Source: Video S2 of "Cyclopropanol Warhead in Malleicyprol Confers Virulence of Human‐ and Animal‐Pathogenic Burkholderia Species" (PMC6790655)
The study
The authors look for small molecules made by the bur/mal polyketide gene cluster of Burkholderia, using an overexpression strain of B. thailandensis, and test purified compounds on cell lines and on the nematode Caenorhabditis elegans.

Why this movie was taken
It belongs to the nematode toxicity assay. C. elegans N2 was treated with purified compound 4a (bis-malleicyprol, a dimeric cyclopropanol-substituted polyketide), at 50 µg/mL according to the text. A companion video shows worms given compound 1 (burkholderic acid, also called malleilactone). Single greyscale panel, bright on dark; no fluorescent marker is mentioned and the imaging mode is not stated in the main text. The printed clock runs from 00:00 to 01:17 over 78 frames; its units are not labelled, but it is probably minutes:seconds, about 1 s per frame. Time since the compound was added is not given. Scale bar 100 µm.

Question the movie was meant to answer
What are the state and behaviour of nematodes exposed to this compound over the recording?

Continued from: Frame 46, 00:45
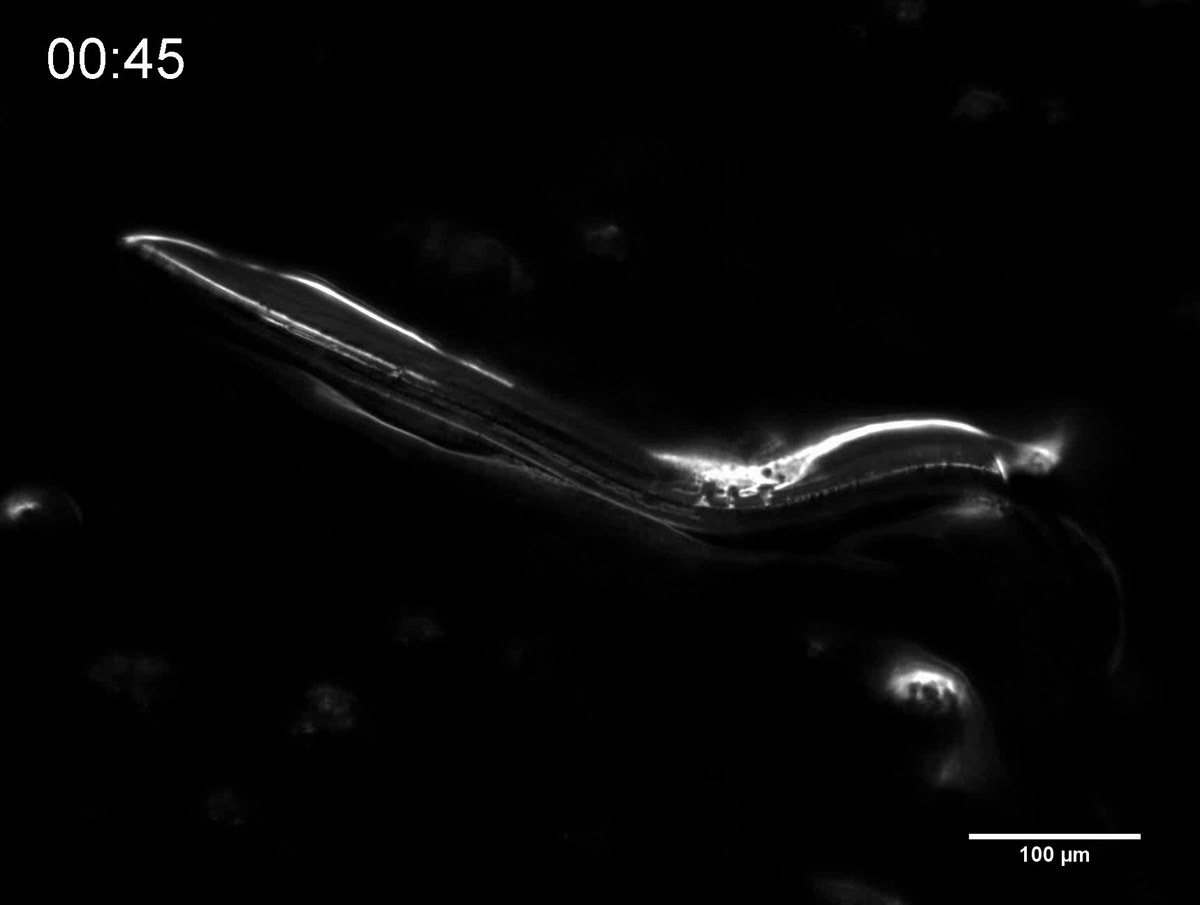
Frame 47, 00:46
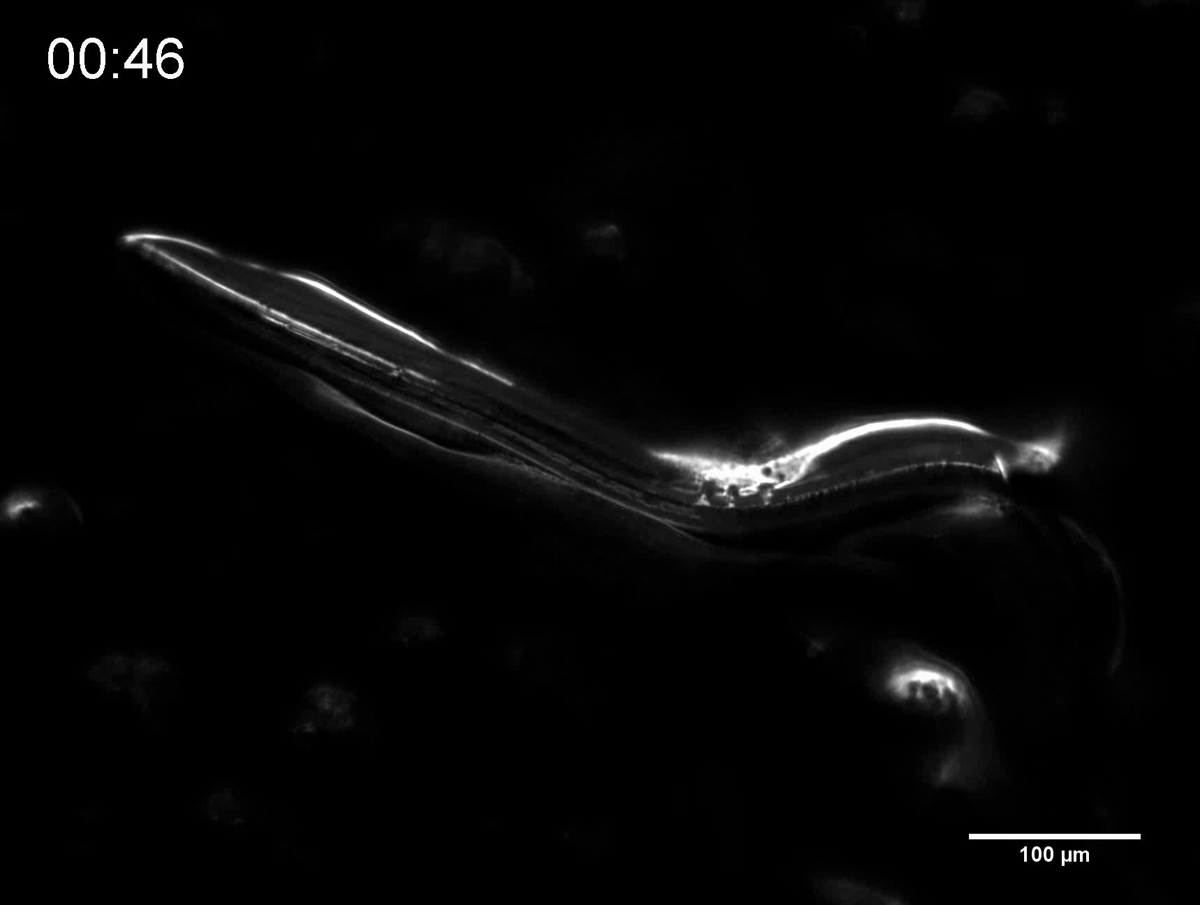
The worm does not move over this second, so the still period reaches about 46 seconds and sustained loss of motor output remains the likeliest reading. The step falls within the window when a feeding worm's next defecation contraction could come, but the vesicle-like spaces at mid-body do not shift and the body does not shorten. One further second adds little to that test.

The serrations along the bend keep the same spacing, about 4–5 µm. Whether they are folds in the cuticle or part of an internal structure, shortening of the muscle beneath them should crowd them together and lengthening should spread them apart. Their constancy therefore gives no sign of a local change in muscle length, though less directly than annuli would. It does not show whether the muscle is slack, locked in contraction or dead, and a quiescent worm could look the same over so short a step.

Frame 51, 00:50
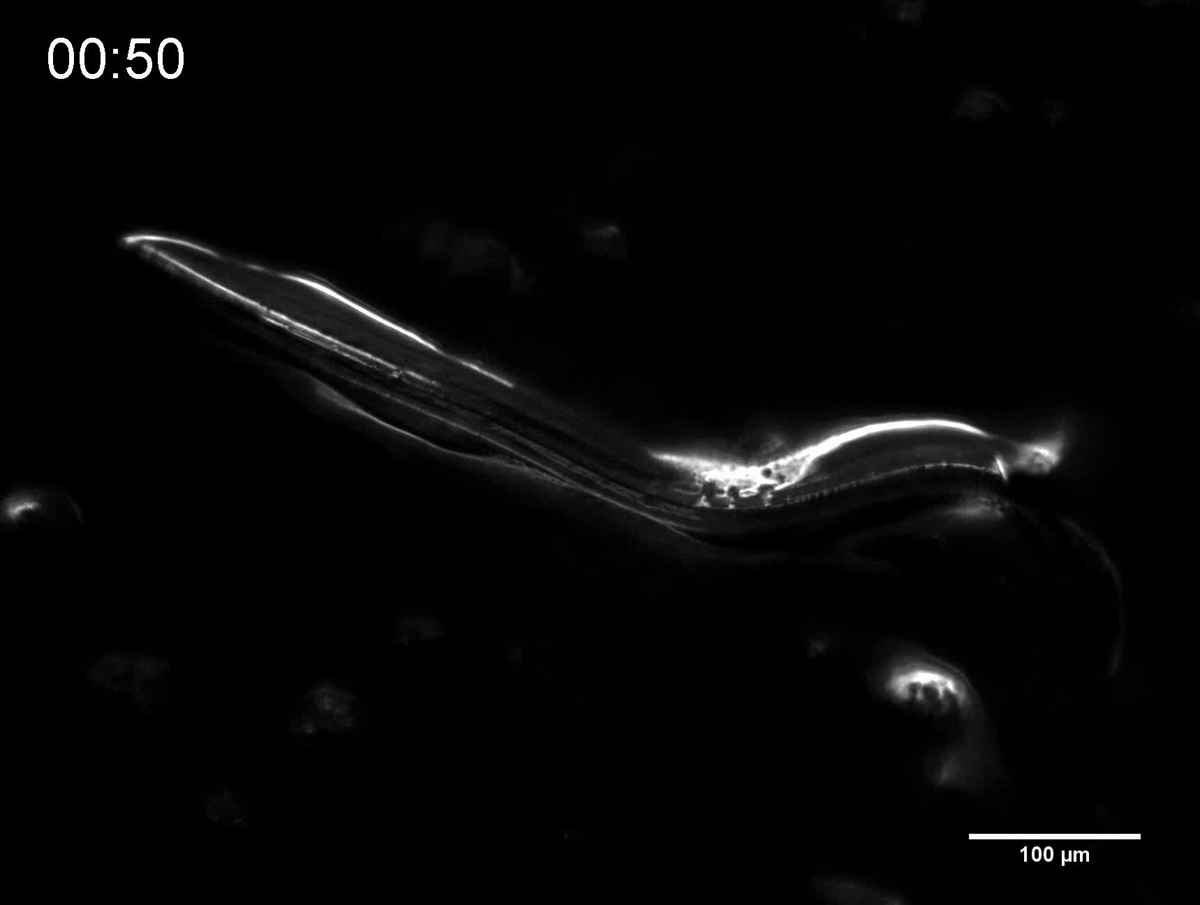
The worm stays motionless for another four seconds, so the still period reaches about 50 seconds, roughly one full defecation cycle of a feeding animal. No body-wall contraction has appeared: the tapered end does not draw back, the serrations keep their spacing and the vesicle-like spaces at mid-body do not slide. The absence now counts a little more toward failure of gut or muscle, or toward death, but a worm away from food may simply have suppressed the rhythm.

In other work, dying worms can pass through a calcium-driven rigor in which body-wall muscle hypercontracts and the body shortens, then relaxes, over minutes or longer. The constant visible length gives no sign of either phase under way here. If this worm is dead, that transition was probably over before the recording or is too slow to see in these seconds; lasting paralysis would look the same.

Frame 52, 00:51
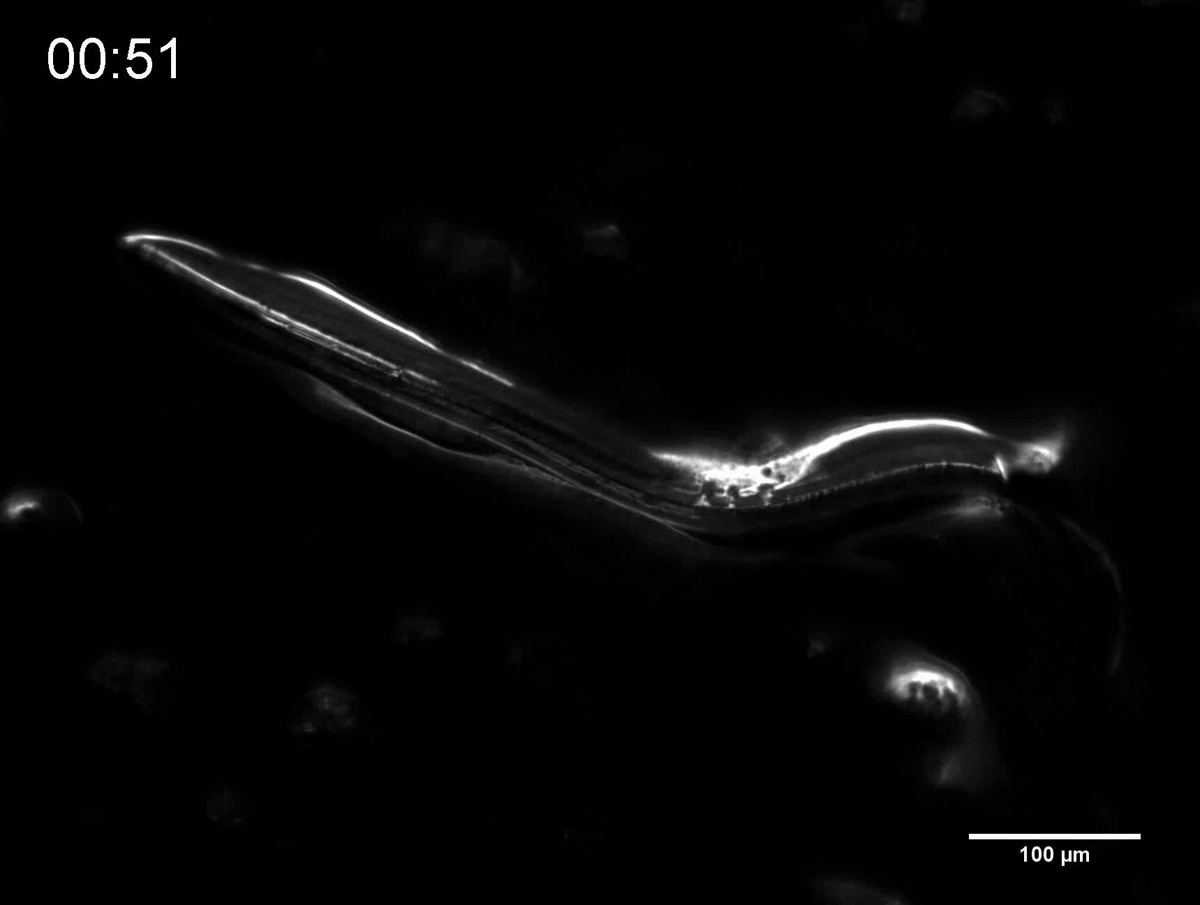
The worm does not move over this second, so the still period reaches about 51 seconds and sustained loss of motor output remains the likeliest reading. The S-bend and tapered end hold their places, the serrations keep their spacing, and the vesicle-like spaces at mid-body neither slide nor deform, as do those in the out-of-focus patch that may be a further stretch of the body. One more second barely extends the test for a defecation contraction.

What would separate the remaining explanations is a challenge rather than more waiting. In other work, worms are scored as dead when they fail to respond to a touch, which normally drives touch neurons, command interneurons and then muscle, and rouses a quiescent animal. No such stimulus is visible here, so the stillness shows only absent spontaneous movement, and paralysis, death and deep quiescence all stay possible.

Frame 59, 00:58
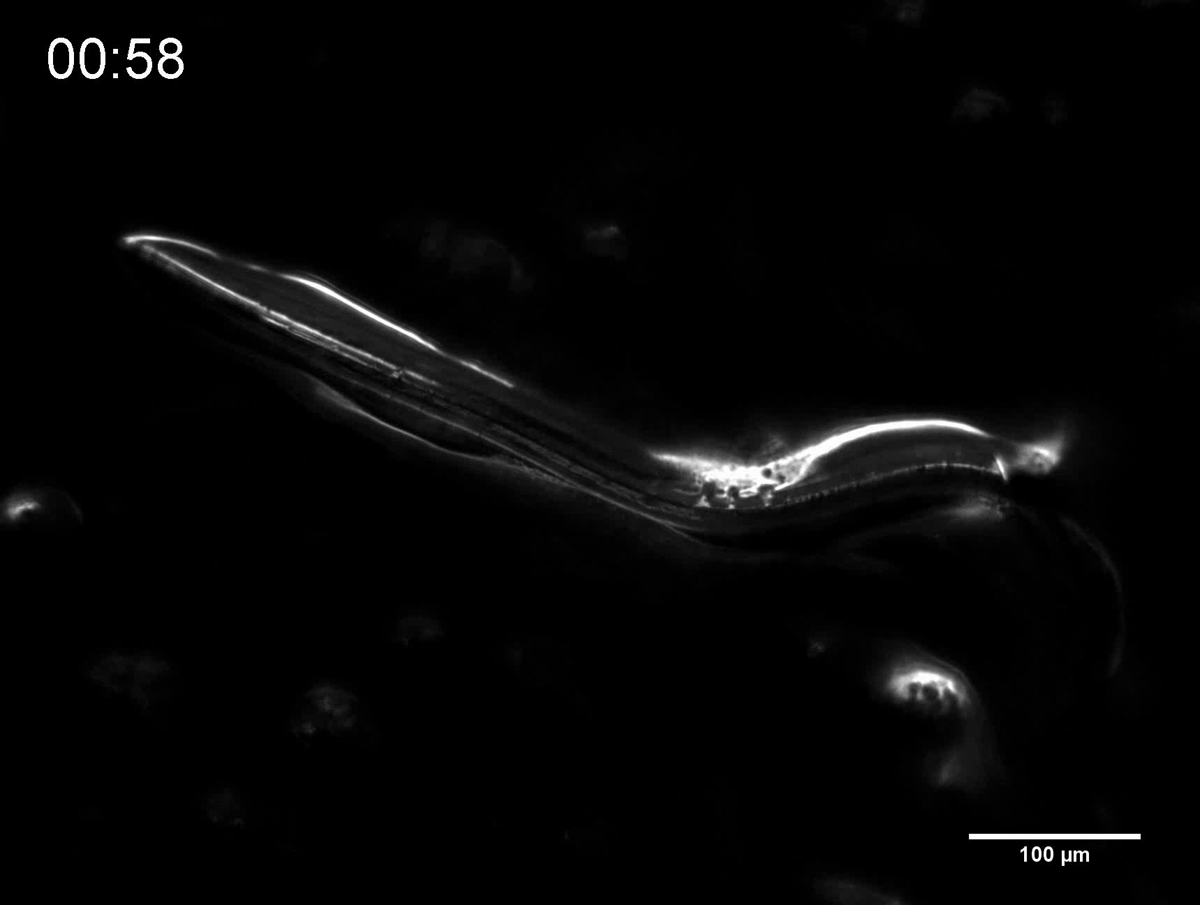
The worm stays motionless for another seven seconds, so the still period reaches about 58 seconds. No brief contraction comes and goes: the S-bend and tapered end hold their places, and the vesicle-like spaces neither slide nor deform. The record now exceeds one usual defecation cycle of a feeding worm, so the missing contraction counts slightly more toward failed gut or muscle, or death, although a worm off food may simply suppress the rhythm.

The serrations keep their spacing, which argues against local shortening. If they are cuticle folds, which is a guess, the cuticle may be buckled by the bend or by lost internal pressure. The fixed spacing shows no buckling developing now, so any such change would have happened before this recording. Paralysis, death and deep quiescence remain unseparated.

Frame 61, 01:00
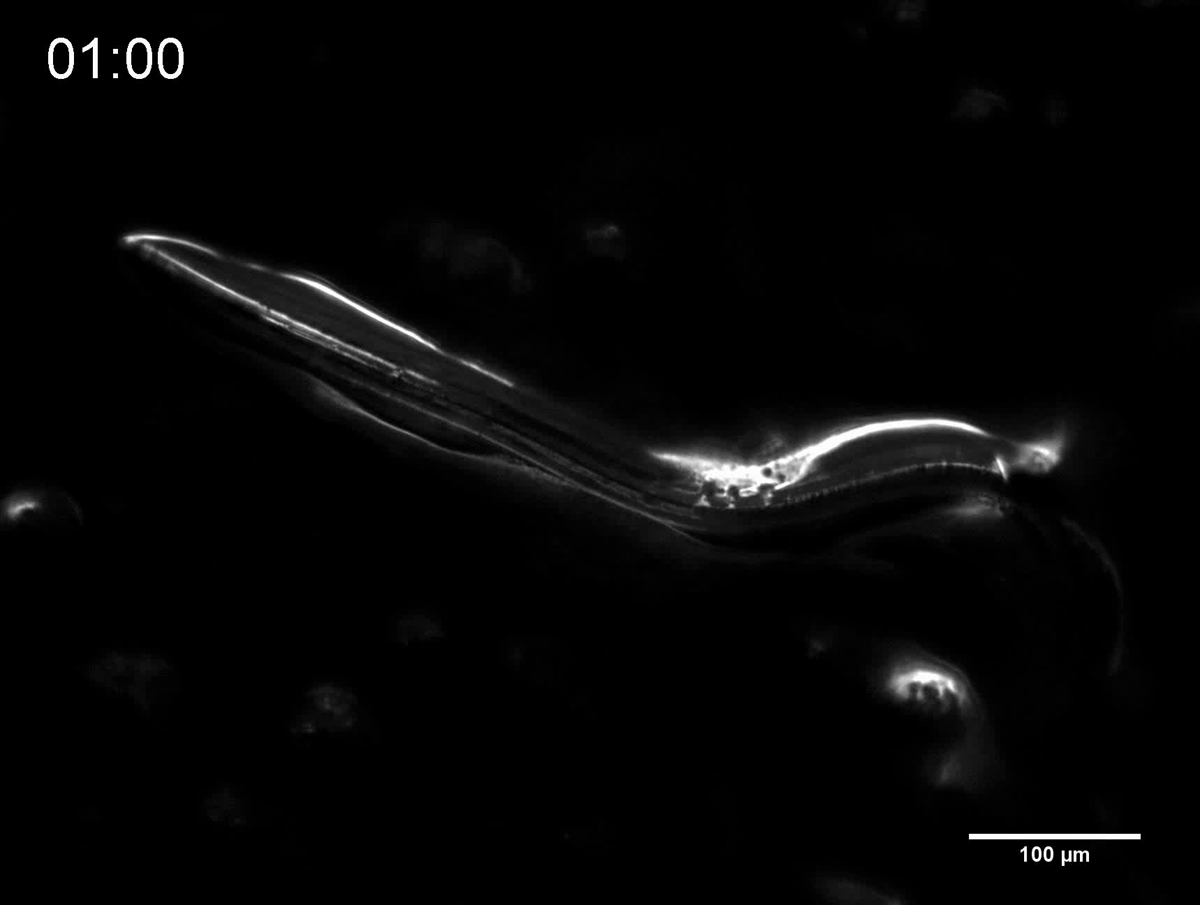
The worm makes no visible movement over these two seconds, bringing the still period to about one minute. The S-bend, the tapered end and the serrated line hold their places, and the vesicle-like spaces neither slide nor deform, so sustained loss of motor output remains the likeliest reading.

The pharynx could help separate paralysis from death, because it has its own small nervous system and its muscle can contract without neural input. In other work, worms whose body-wall muscle is paralysed can keep pumping. Even at one frame per second, such pumping should catch the lumen or grinder in different states from frame to frame. No such flicker appears, but no pharyngeal bulb can be identified in this focal plane, so the test is not available here. Paralysis, death and deep quiescence remain unseparated.

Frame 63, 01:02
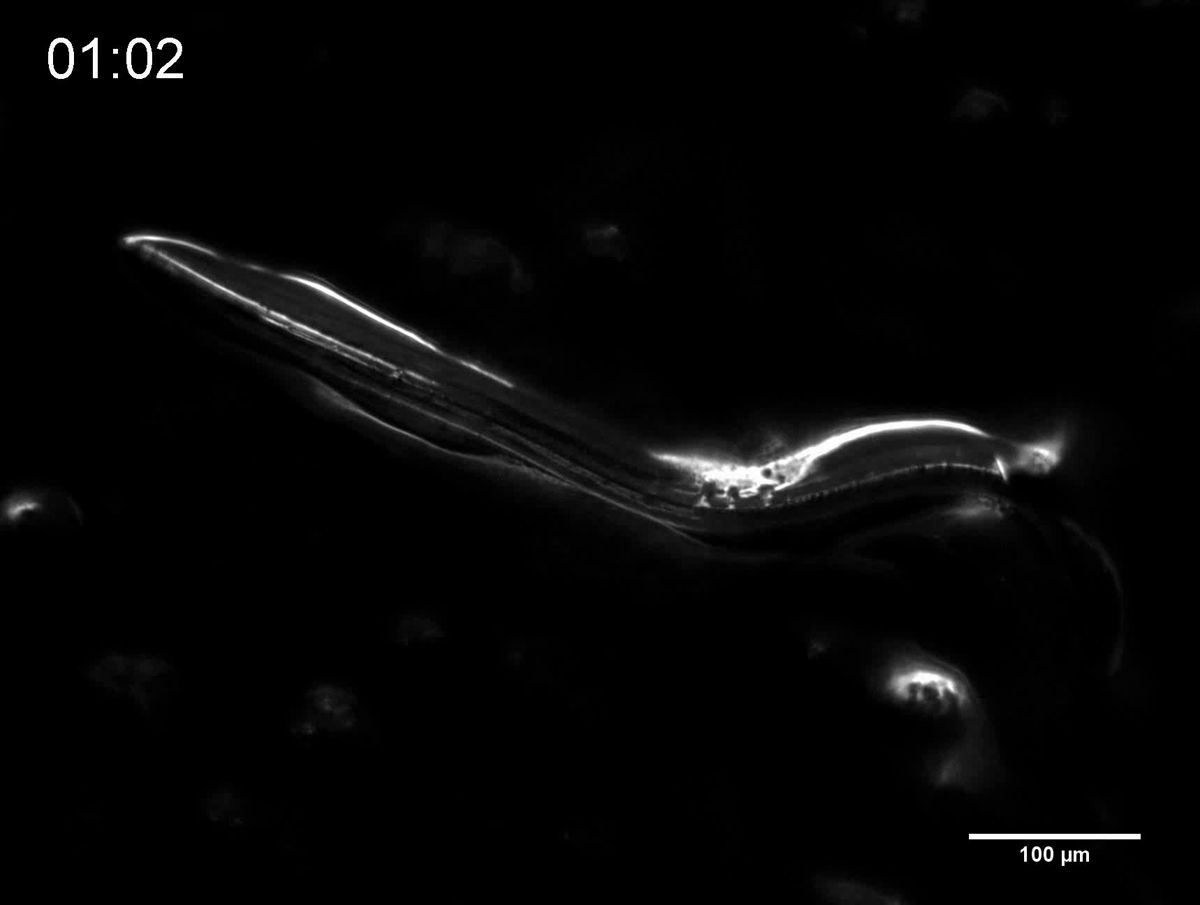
The worm stays motionless for another two seconds, bringing the still period to about 62 seconds. The S-bend, the tapered end and the vesicle-like spaces hold their places, so sustained loss of motor output remains the likeliest reading, with paralysis, death and deep quiescence still unseparated.

The stillness alone does not show how bis-malleicyprol might act. In other work, the cyclopropanol group readily opens to a reactive β-keto radical after losing one electron, and the toxicity of these compounds is attributed to it [PMC9359912]. If that radical damages enzymes or cofactors here, which is a guess, a broad metabolic failure could silence nerve and muscle together without rupturing the body wall. The outline again shows no swelling or leak, which is compatible with that idea but equally with a selective neuromuscular block. The companion recording helps with attribution: burkholderic acid, the isomer with the ring opened, is reported inactive on nematodes [PMC12790350], and worms given it keep moving. Untreated worms, and more than one worm given bis-malleicyprol under the same mount and light, would still be needed.

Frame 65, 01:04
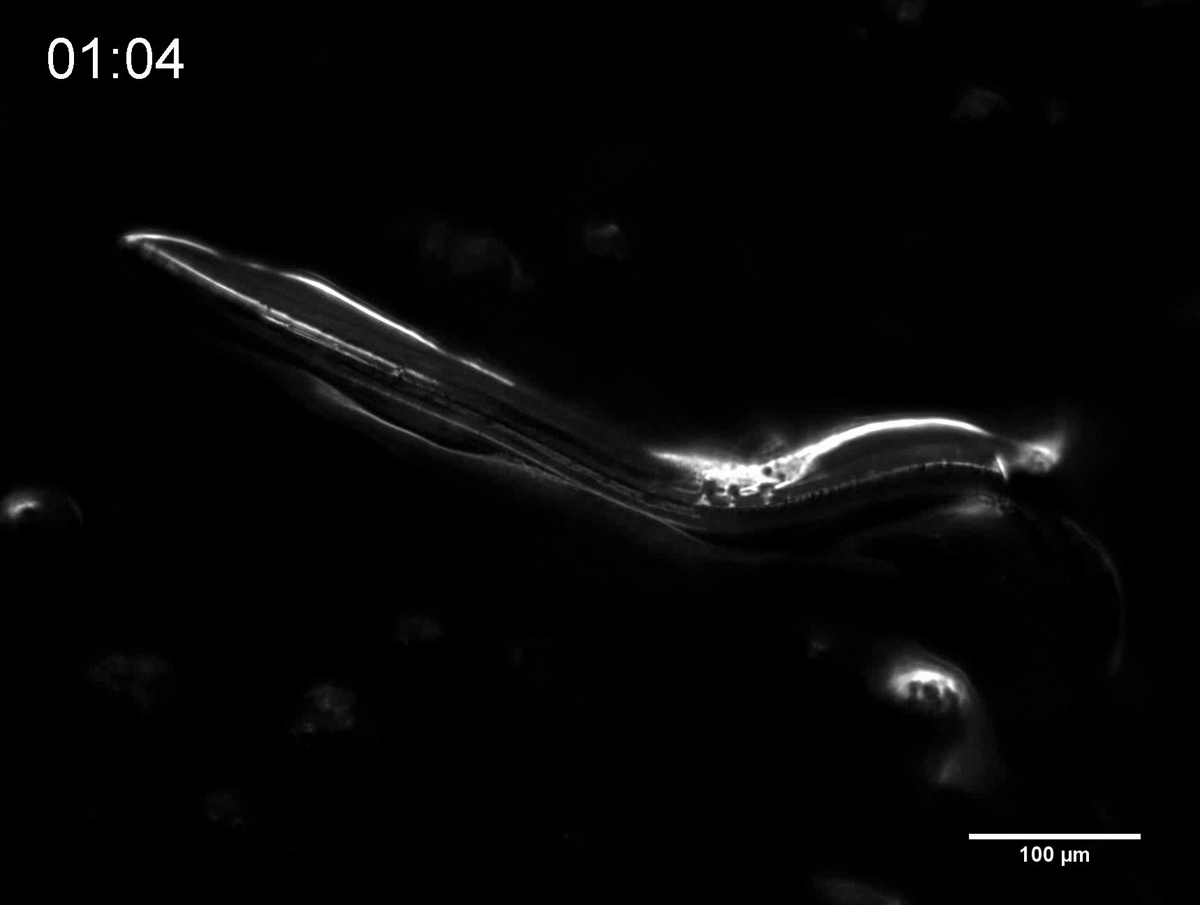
The worm still generates no bend or twitch, bringing the still period to about 64 seconds. The S-bend and tapered end keep their shape, and the vesicle-like spaces keep their spacing. The body has shifted by less than about a micrometre since the start, with no change in curvature, and the surrounding particles have shifted by a similar amount. The whole field has therefore drifted passively, and muscle contraction is not needed to explain it.

The persistence of the bend raises a mechanical question. A worm's pressurised body and elastic cuticle should tend to straighten it when its muscles relax. A bend held for a minute therefore probably needs sustained muscle tone or rigor, a body softened by lost pressure, or a mount that holds the shape. The frames cannot choose among these, but an animal that is flaccid, fully pressurised and free to straighten fits less well. Paralysis, death and deep quiescence remain unseparated.

